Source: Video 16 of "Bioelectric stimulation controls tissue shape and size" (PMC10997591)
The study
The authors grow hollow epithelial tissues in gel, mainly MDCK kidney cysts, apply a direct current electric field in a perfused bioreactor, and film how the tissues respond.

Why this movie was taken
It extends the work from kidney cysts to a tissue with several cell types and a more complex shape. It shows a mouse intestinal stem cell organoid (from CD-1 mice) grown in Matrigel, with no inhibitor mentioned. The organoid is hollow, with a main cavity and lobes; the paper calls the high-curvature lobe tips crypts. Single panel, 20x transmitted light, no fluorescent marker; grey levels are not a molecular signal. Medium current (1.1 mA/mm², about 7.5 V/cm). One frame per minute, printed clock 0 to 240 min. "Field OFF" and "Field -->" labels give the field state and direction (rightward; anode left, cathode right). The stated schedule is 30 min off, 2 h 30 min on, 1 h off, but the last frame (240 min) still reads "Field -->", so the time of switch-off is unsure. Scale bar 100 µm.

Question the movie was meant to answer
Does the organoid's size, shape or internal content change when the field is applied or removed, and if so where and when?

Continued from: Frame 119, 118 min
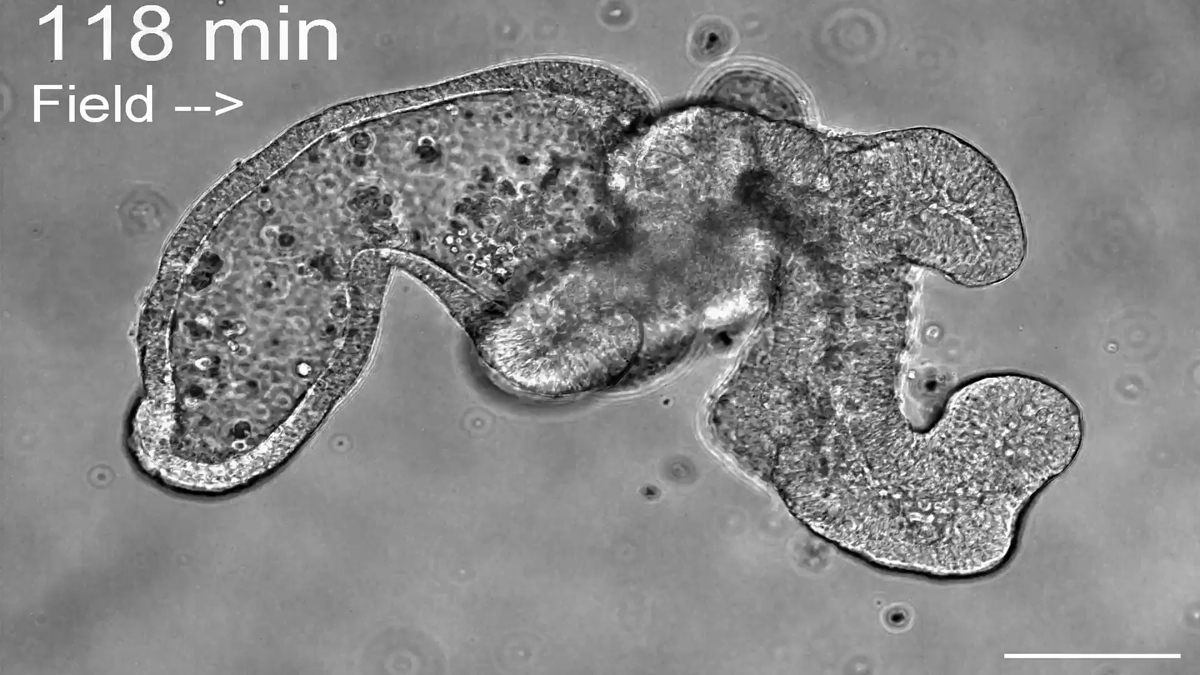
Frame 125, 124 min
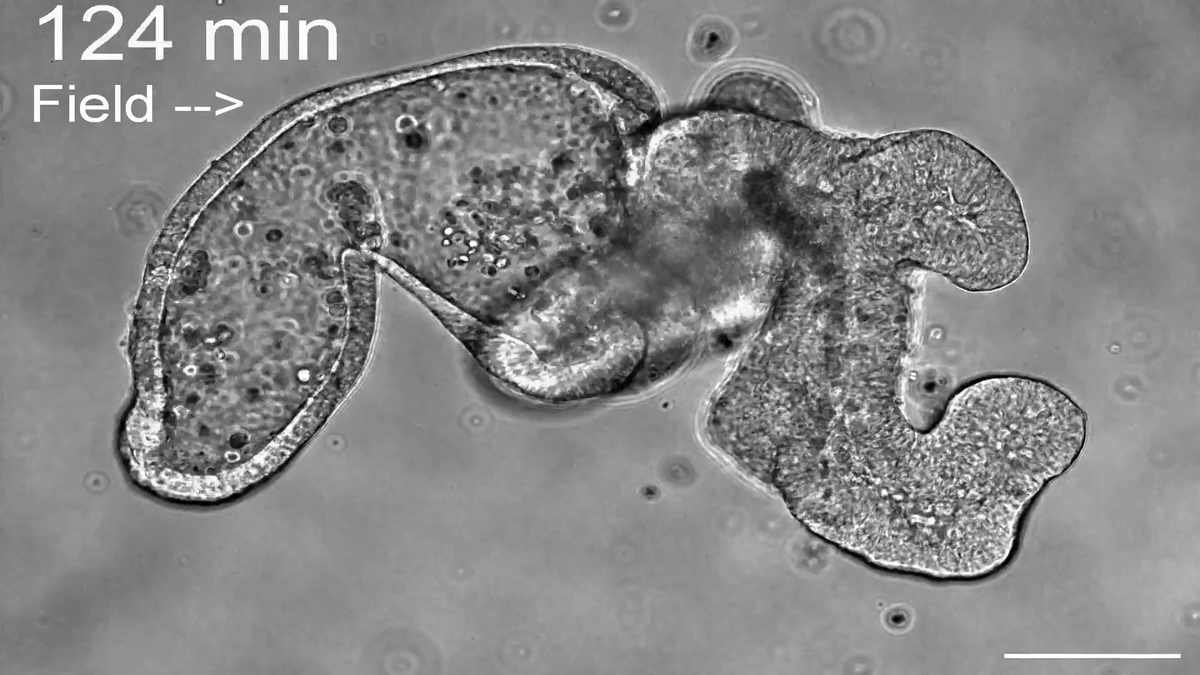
The anode-side crypt is inflating faster, and its cavity now extends into the base of the lobe. The outer basal surface bulges about 10 to 12 µm over the proximal arm and bend in six minutes, and 6 to 7 µm at the distal arm and tip, roughly what the previous fifteen gave, while distant gel particles stay still. The inner wall between the bend and the central crypt draws into a thin, straight sheet and the bend sharpens to a crease, as expected if luminal pressure puts the columnar cells under tension and flattens them.

Packed contents at the neck loosen, and by 123 to 124 min a curved apical border opens inside the crypt I called end-on, facing this cavity. It is therefore probably a side bud sharing the same lumen, so fluid could enter from next door as well as by local secretion, though focus may exaggerate the suddenness.

The cathode-side tips shift only 2 to 3 µm toward the cathode, perhaps pushed by the expanding lobe. The upper tip's branched cleft persists and sharpens, which strengthens the case for a narrow lumen.

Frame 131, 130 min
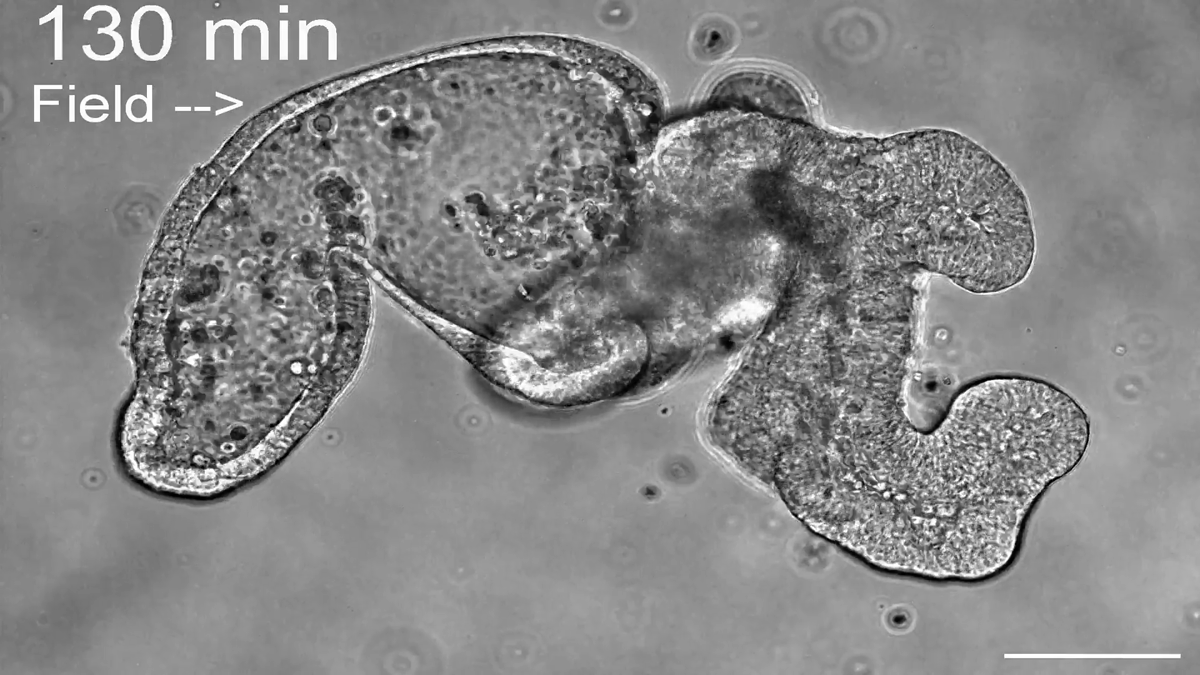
The anode-side crypt is still inflating, and the expansion is concentrated in its proximal arm, next to the central body. There the outer basal surface rises another 6 to 7 µm while gel particles stay nearly still. The crease at the inner bend moves a similar distance toward the anode, and the wall behind it stays a taut sheet. The distal arm does not widen clearly, and its tip is carried about 5 µm toward the field's anode-side bend, as if the swelling cavity were lifting it. Continued secretion or inflow from the central body, acting on a more stretchable wall, could explain this uneven growth.

Luminal contents near the neck loosen abruptly between 125 and 126 min: the loose cluster becomes smaller and sits closer to the body, probably displaced by fluid, though focus contributes. A fine cellular mosaic now shows across the cleared cavity. This is probably the roof or floor epithelium seen face-on, so some small "shed cells" in earlier notes may have been wall cells.

The cathode-side crypts remain dense, shifting only 2 to 3 µm toward the cathode.

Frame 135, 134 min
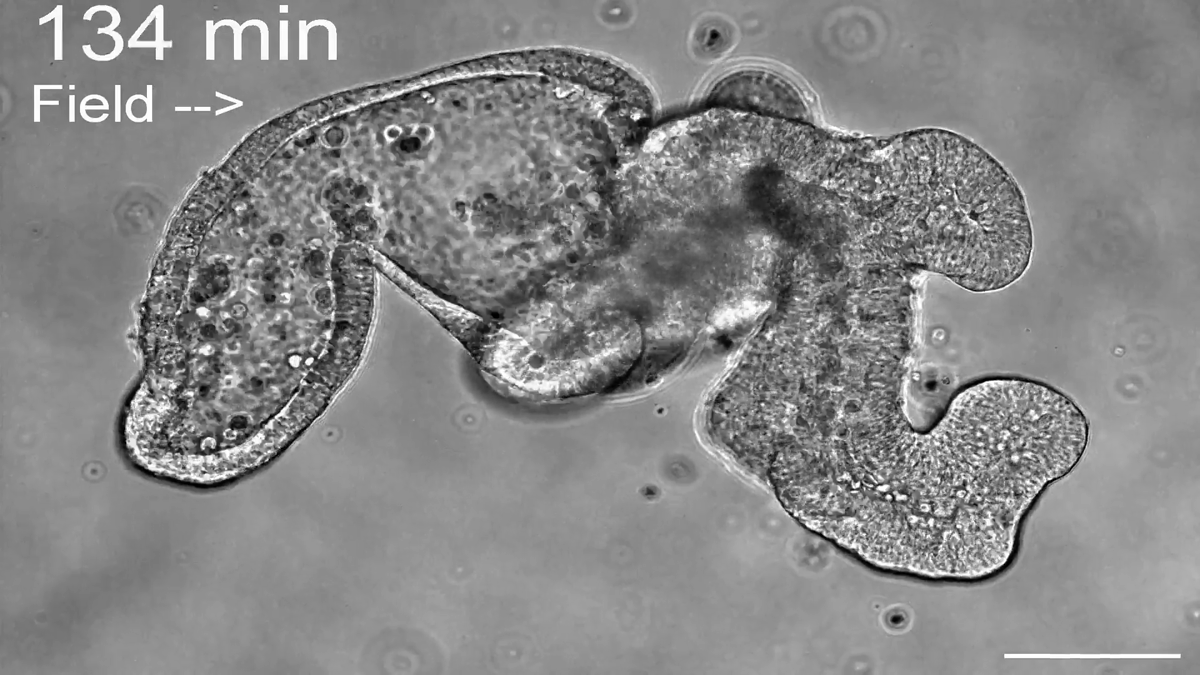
The anode-side crypt has reversed and is now losing fluid, although the label still shows the field on. Its outer basal surface draws inward about 8 to 9 µm over the proximal arm, fastest from 130 to 132 min. The distal tip pulls back about 6 µm and the inner crease returns toward the body, while gel particles barely move. The inner sheet shortens and thickens, and the outer wall thickens too. The columnar cells are probably regaining height elastically as luminal pressure and tension fall.

Water has probably escaped through strained junctions or a small tear, as in other inflated epithelia, or passed into the central body. No breach, ejected material or matching swelling elsewhere is visible, so the route is unknown. Such speed makes reduced secretion alone less likely.

The luminal cluster fades and a round body appears beside the side bud's apical border, perhaps carried by flow, though focus could contribute. The cathode-side crypts stay dense and drift back only 1 to 2 µm.

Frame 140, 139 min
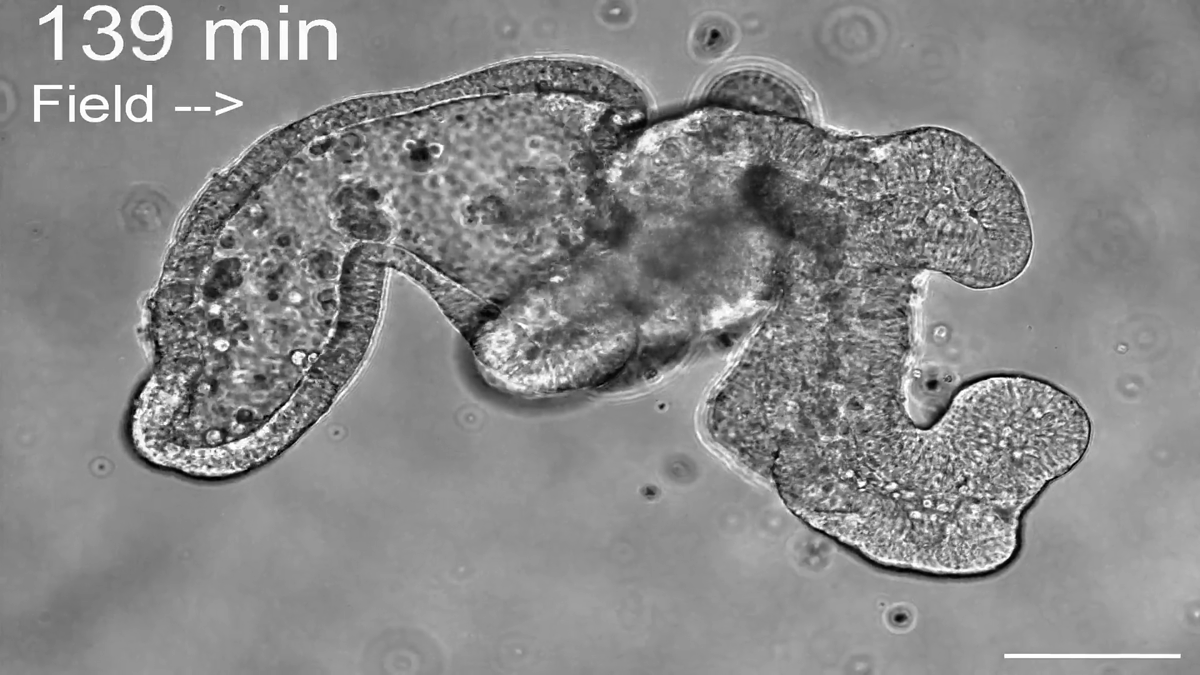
The anode-side crypt is still deflating with the field labelled on, but more gradually: its upper basal surface falls about 5 to 6 µm in five minutes, compared with 8 to 9 µm in the previous four. The outer wall of the proximal arm thickens from roughly 14 to 20 µm, and the inner sheet becomes shorter and thicker as the crease moves toward the body. The columnar cells are probably recovering height as luminal tension falls, although active contraction could help. A slowing, sustained loss fits fluid leaving through a persistent leak or into the central body, with less pressure driving it.

Gel particles beside the outer bend and tip move about 4 µm toward the body while distant ones barely move, so the shrinking lobe is probably letting stretched Matrigel recoil. The side bud's apical border becomes less distinct, consistent with a connected lumen narrowing, though focus could explain it. No breach or ejected material is visible, and the cathode-side crypts neither swell nor open to receive the fluid.

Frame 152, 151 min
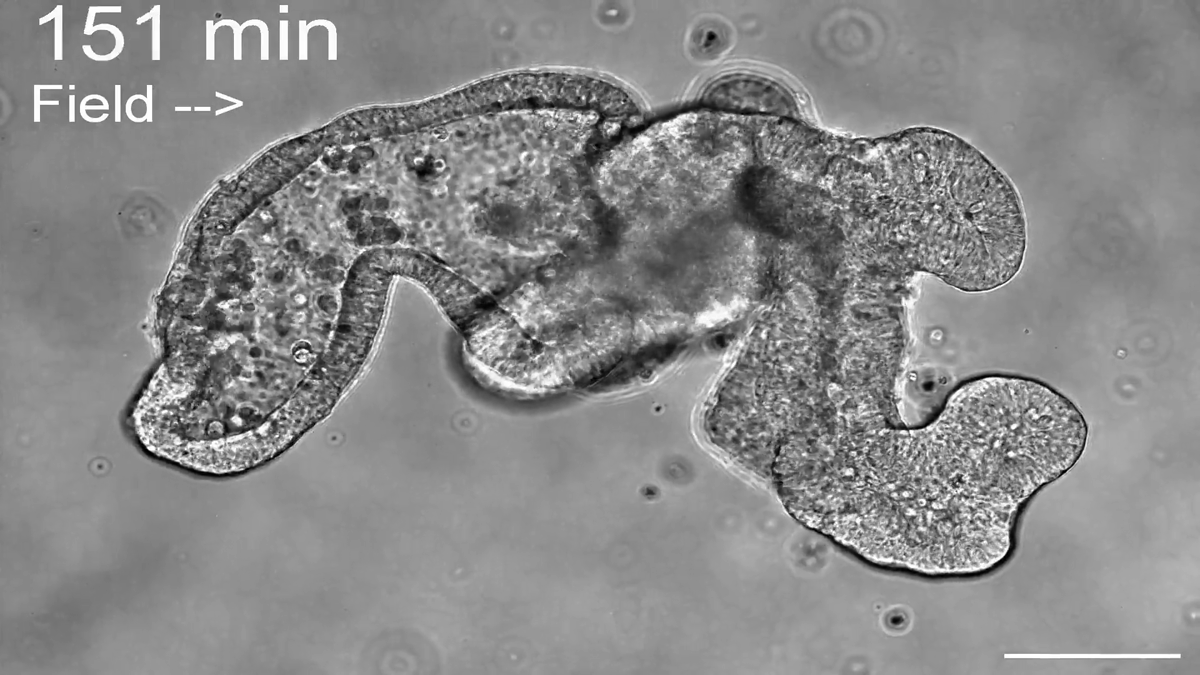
The anode-side crypt is still losing fluid with the field labelled on, at a slower pace: its outer basal surface falls another 5 to 7 µm in twelve minutes, and the lumen narrows from about 70 to 65 µm near the bend. The columnar wall keeps recovering height. The outer wall thickens from roughly 21 to 25 µm, and the taut inner sheet becomes a striated, rounded fold as its crease blunts. This fits elastic recoil as luminal pressure declines, with a leak probably outpacing secretion. The lobe stays open, so this is partial deflation and not collapse.

From about 143 min, the inner sheet's apical border can be followed into the side bud, strengthening the case for a shared lumen. Dark bodies crowd the outer bend, probably retained shed cells in a smaller space, though focus could contribute.

The cathode-side crypts drift only 2 to 3 µm, largely with the gel. A dark band sharpens in their trunk without widening it, so a fluid-receiving cavity there is unproven.

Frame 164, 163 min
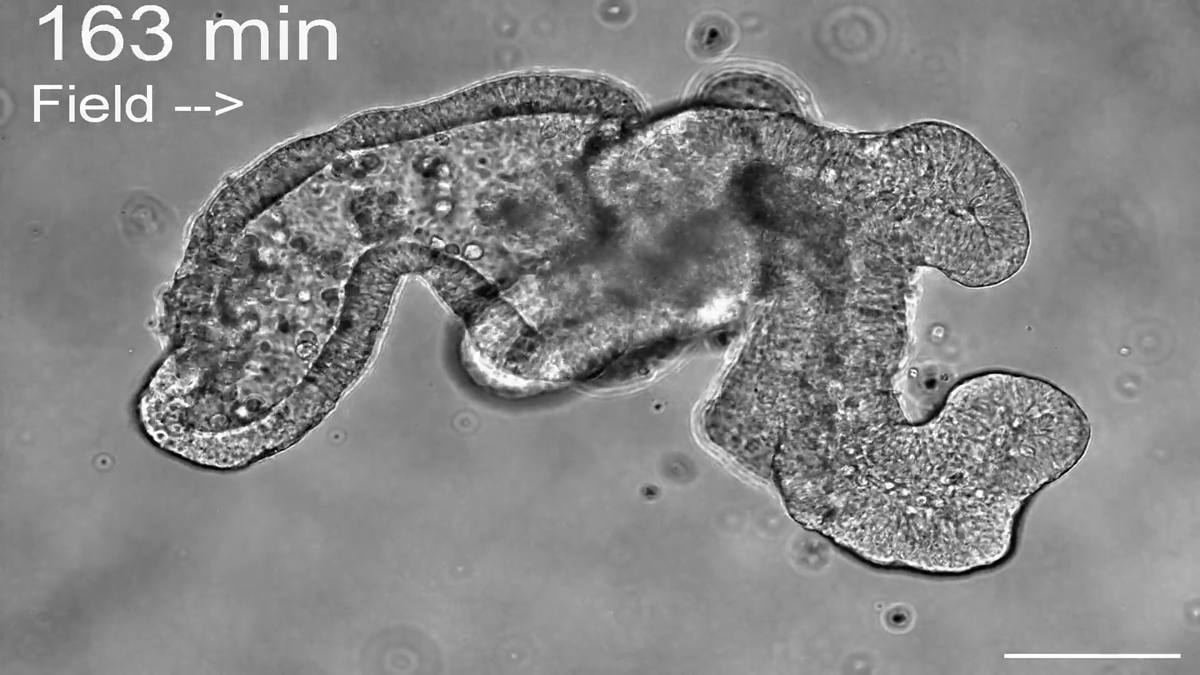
The anode-side crypt is still relaxing, but with the field labelled on its deflation has slowed and become uneven. The outer basal surface of the proximal arm moves only 1 to 2 µm in twelve minutes, after falling 5 to 7 µm over the previous twelve. The distal end keeps shrinking: its tip draws back about 5 µm while the nearby gel hardly moves, and the outer wall at the bend thickens from roughly 22 to 25 µm, narrowing the lumen. At the inner fold the crease moves about 7 µm toward the body, mostly after 157 min, while the sheet leading to the side bud shortens and stays thick. The columnar cells are probably still regaining height and packing closer. Leak may now exceed secretion only slightly, at lower pressure.

From about 157 min, one and then two or three refractile round bodies appear along this fold's apical border, and others beside a luminal cluster. In other epithelia crowding drives live-cell extrusion, so newly shed cells are plausible, but no cell is seen leaving the wall; older bodies settling or entering focus could look the same.

The cathode-side crypts stay dense, drifting about 2 µm. Their trunk's dark band fades without widening, weakening the idea that it receives fluid.

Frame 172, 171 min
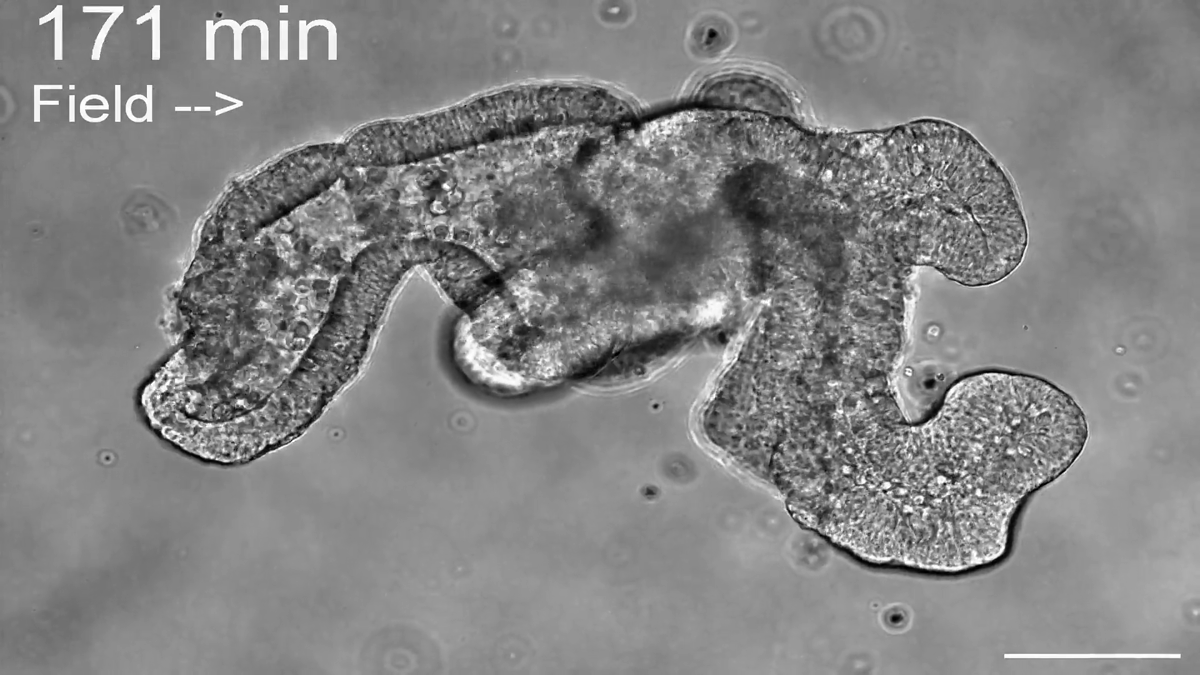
The anode-side crypt is losing fluid faster again with the field still labelled on: the slowing at 163 min was only temporary, not a lasting balance of leak and secretion. Its lumen narrows from about 63 to 43 µm near the bend, and the proximal arm's outer wall thickens from roughly 22 to 28 µm as its columnar cells regain height.

The outer wall folds inward opposite the inner crease, where a shallow dent deepens into a sharp basal notch, mostly after about 167 min. Its basal surface falls about 15 µm there, against 5 µm further along the arm. Falling pressure has probably let a previously stretched, now over-long wall buckle, although local actomyosin contraction could set the site.

Round bodies crowd the smaller lumen, and the refractile one beside the inner fold disappears by 170 min, perhaps by flow or focus. No breach or ejection is seen. The cathode-side crypts barely move and show no matching swelling, so where the fluid goes remains unknown.

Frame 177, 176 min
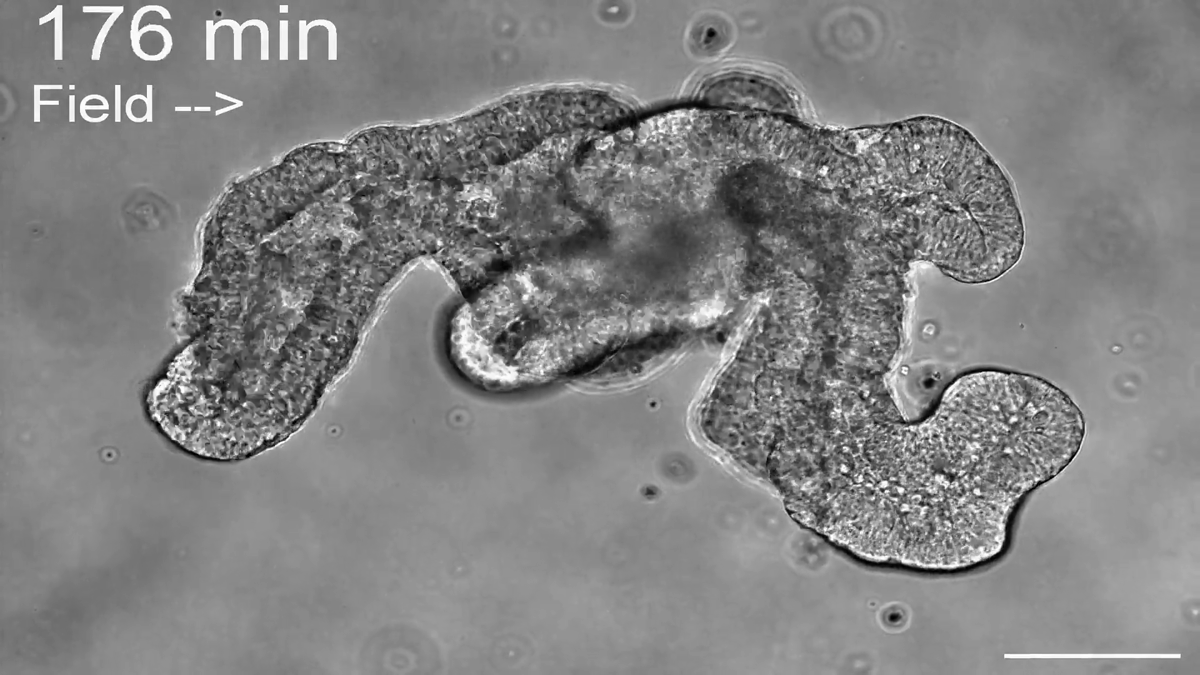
The anode-side crypt is now emptying almost completely with the field still labelled on, so the partial deflation described earlier has become near-closure. Its lumen near the bend shrinks from about 43 µm to a ragged strip of perhaps 15 to 20 µm. The walls thicken inward to fill the space: the smooth apical borders fade first at the tip and inner fold, from about 173 min, then along the proximal arm by 176 min. The basal outline moves in about 5 to 7 µm along both arms and only 2 µm at the tip, much less than the lumen loses, so the columnar cells are probably regaining height and pressing their apical faces back together around the retained bodies.

A focus change could hide these borders, but the cathode-side crypts keep their sharp cell texture, favouring real closure. Fluid has probably left faster than secretion could replace it, through a leak or toward the central body, though increased absorption is possible. The cathode-side crypts shift only 2 to 4 µm and do not swell. No breach or ejected material appears.

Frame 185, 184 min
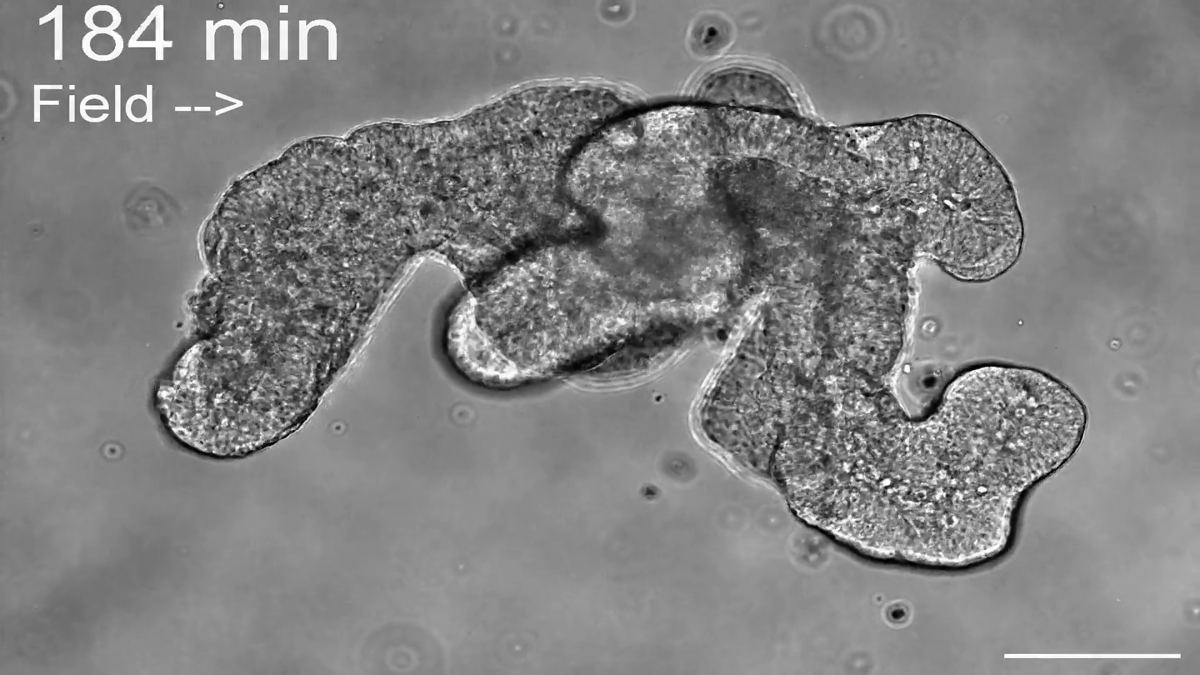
The anode-side crypt has finished closing with the field still labelled on. The remaining luminal strip disappears by 178 to 179 min, while cell texture in the cathode-side crypts is still sharp, and packed cells now span the lobe. The columnar walls have probably met across the retained bodies after most of the fluid left. The outer basal outline stays closed but scalloped, as expected of a stretched wall now slack over a smaller volume. Its tip moves about 3 µm toward the body, partly with the gel.

The field probably went off just after closure. Between 180 and 181 min tissue and gel jump 1 to 2 µm toward the cathode, at the scheduled switch-off, although the label does not change; in the paper's companion organoid, whose label also never changes, an open lumen collapses between 180 and 182 min.

The side bud's dark interior shrinks and is gone by 183 min, so it may have emptied too, across the probable switch-off. A focus change is a real alternative here, since the upper cathode-side crypt's cleft also blurs late.

A continuous dark border now separates the bud and central body from the lobe, suggesting overlap in depth; the shared lumen I favoured earlier is therefore less certain. The cathode-side crypts do not swell, and no ejected material appears.

